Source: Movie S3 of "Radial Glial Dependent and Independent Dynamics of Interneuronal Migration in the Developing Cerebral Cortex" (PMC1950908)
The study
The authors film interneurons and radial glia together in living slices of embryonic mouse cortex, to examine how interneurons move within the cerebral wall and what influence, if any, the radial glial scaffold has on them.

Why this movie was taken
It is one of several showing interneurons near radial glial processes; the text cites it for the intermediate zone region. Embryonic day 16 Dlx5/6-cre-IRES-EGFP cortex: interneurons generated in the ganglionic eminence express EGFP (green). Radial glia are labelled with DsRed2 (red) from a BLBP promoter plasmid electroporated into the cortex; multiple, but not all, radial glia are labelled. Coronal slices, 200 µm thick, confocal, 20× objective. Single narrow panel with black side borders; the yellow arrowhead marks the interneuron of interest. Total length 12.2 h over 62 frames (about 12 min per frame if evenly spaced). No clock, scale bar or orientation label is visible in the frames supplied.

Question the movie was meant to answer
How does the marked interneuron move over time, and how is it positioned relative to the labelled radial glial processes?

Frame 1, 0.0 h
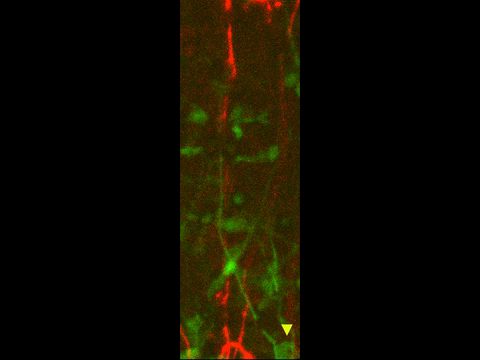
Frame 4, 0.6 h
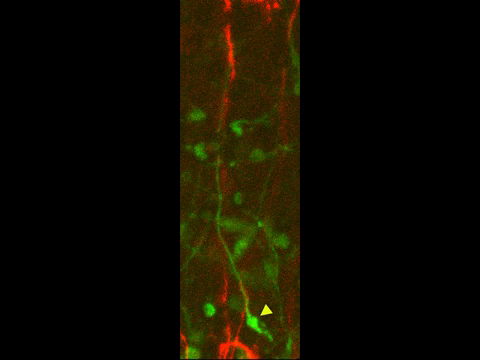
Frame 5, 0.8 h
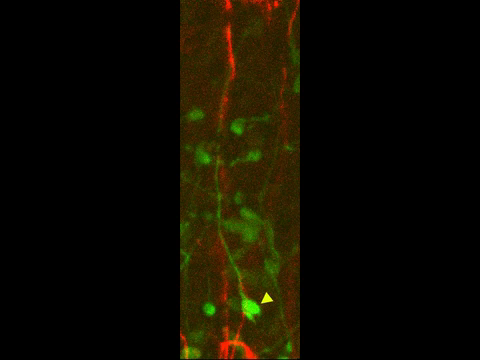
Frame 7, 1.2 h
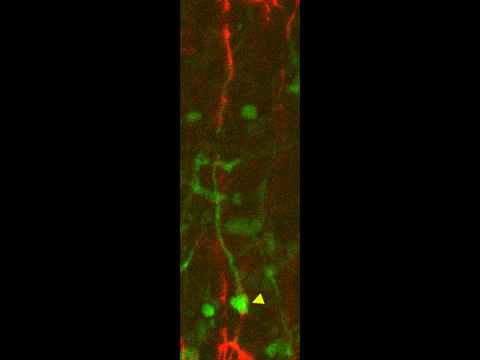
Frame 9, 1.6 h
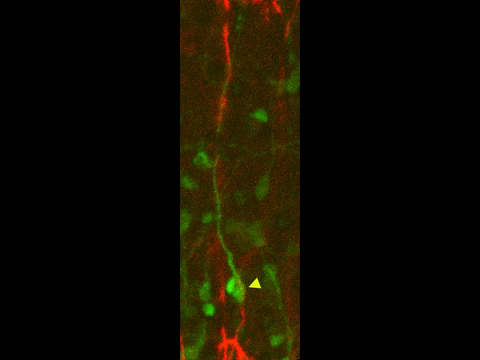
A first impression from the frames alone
The first long rest begins as the soma uses up a leading process laid down earlier, and ends on a new process. Seen: a long EGFP process is already in place along the radial route at 0.0 h. The soma steps up it until about 5.0 h with no obvious compensating growth at the far end. EGFP overlaps the fibre ahead until about 4.8 h and is mostly short or absent there once the soma parks. The cell leaves at 9.0 h along a different, angled process. Inference: run length may be set by the process already built, and the rest may be the time needed to build or choose a new one. That would explain a rest of over three hours without glial adhesion or a simple timer. Caveat: the far tip is dim and overlaps DsRed2, so it may continue out of focus.

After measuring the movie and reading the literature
Stopped neuron still had a process ahead
One migrating interneuron climbed along a long process whose tip was still advancing at first; when it stopped for about four hours a short process, apparently a new branch, was still attached ahead of it for the first half of the stop, and it then left along a different process.

What cannot be tested comes first: this is one cell in one optical view, without a membrane label, so the cause of the rest and the ownership of some dim process pieces remain open.

An interneuron climbing the cortical wall extends a thin leading process and its cell body follows in jumps. The first reader proposed that this cell stopped at 5 h because it had used up a process laid down earlier. The movement is real: the soma climbs for 5 h, hardly moves until frame 45, then steps off the labelled glial fibre at frame 46 along an angled process. The visible process also shortens greatly, from over 250 px to 30-50 px.

Three points go against simple exhaustion. The process was not finished at the start: its front moves to the top of the field by frames 6-9. Before parking, a left limb emerges from the trunk while the limb on the original route fades. At parking, that left limb is still attached: its neck exceeds control in 11 of 11 frames 26-36, then is lost, so it covers 11 of the 20 frames of the rest. The limb is short, and its distal piece may belong to another cell, because the bridge to it passes control in only about 6 of 20 frames and the piece is visible separately earlier.

The exit process is partly visible from frame 26. Its link to the soma strengthens only in frames 41-45, just before the jump. It may be the cell's own limb or, at first, the tail of a second interneuron that passed in frames 20-30.

The second rest gives mixed support: the segment nearest the soma passes control in 9 of 17 frames and the next in 14 of 17, the latter partly crossed by another fibre.

Elsewhere, one S5 cell stays put for 19 frames with long forked processes and then runs down. S4 and S7 agree by eye only. None of four movies shows rest by exhaustion, but process length was not measured there, so a rule based on a short process is not excluded.

The source shows this cell in Figure 2B and describes guidance, pausing and detachment; Figure 5 shows branched leading processes in other cells. Branch splitting, pruning and pauses are well described, nearest in PMC7642122. My inference is ordinary branch selection, perhaps with glial attachment. What remains new is only the order of events in one cell.

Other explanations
1. Run length set by a pre-built process, about 12%. For: the visible process shortens from over 250 px to 30-50 px and rest follows; the process is short in the second rest too. Against: the tip was advancing early; the process was not exhausted at parking; S5 rests with long processes (1 cell). A rule that rests begin below some length, rather than at zero, is not excluded.

2. Glial adhesion, about 25% as a contributor, compatible with the best explanation. For: the soma abuts the labelled fibre in frames 26-45. Against: the cell rests again for at least 3.2 h off the labelled fibre (frames 46-62), though unlabelled glia may be there. No perturbation was made.

3. The exit process is at first the tail of a second interneuron, about 20%. For: that cell rises past in frames 20-30, its tail is colinear, and the lower end is detached from the marked soma until about frame 41. Against: an out-of-plane gap would look the same.

4. Focus change explains fading of any single limb, about 35%. The red fibre also has gaps and the soma dims at frames 22-25.

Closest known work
Nearest: PMC7642122 (opened, passages). Same: Dlx5/6-CIE MGE interneurons with growth-cone splits, side branches (1.18/h, lasting 28.8 min), swelling before nucleokinesis, pauses averaging 31 min. Differs: explant co-culture, no radial glia; tracks stopped after 60 min stationary.

PMC11412908 (opened, passages): growth cone divides into paired branches and one is eliminated; leading-process dynamics linked to radial reorientation; PAK3 mutants.

PMC5847171 (opened, passages): two-stroke migration; CCP1 and MLCK control pausing; not process length.

PMC1950908 (source, opened): the same cell, pause and detachment.

PMC7490296: search hit only.

Left as new: only the order of events in one cell, with branch exchange before a roughly 4 h rest beside a labelled glial fibre. No new principle.

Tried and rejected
- Automatic tip calling was too noisy.
- The whole-path left-limb average is contaminated by soma and swelling; it was replaced by separate segments with random-segment controls.
- Wider radial arcs catch neighbours and the arrowhead.
- Searches for rest by process exhaustion, or for interneurons following a predecessor's tail, gave no match in titles or abstracts.

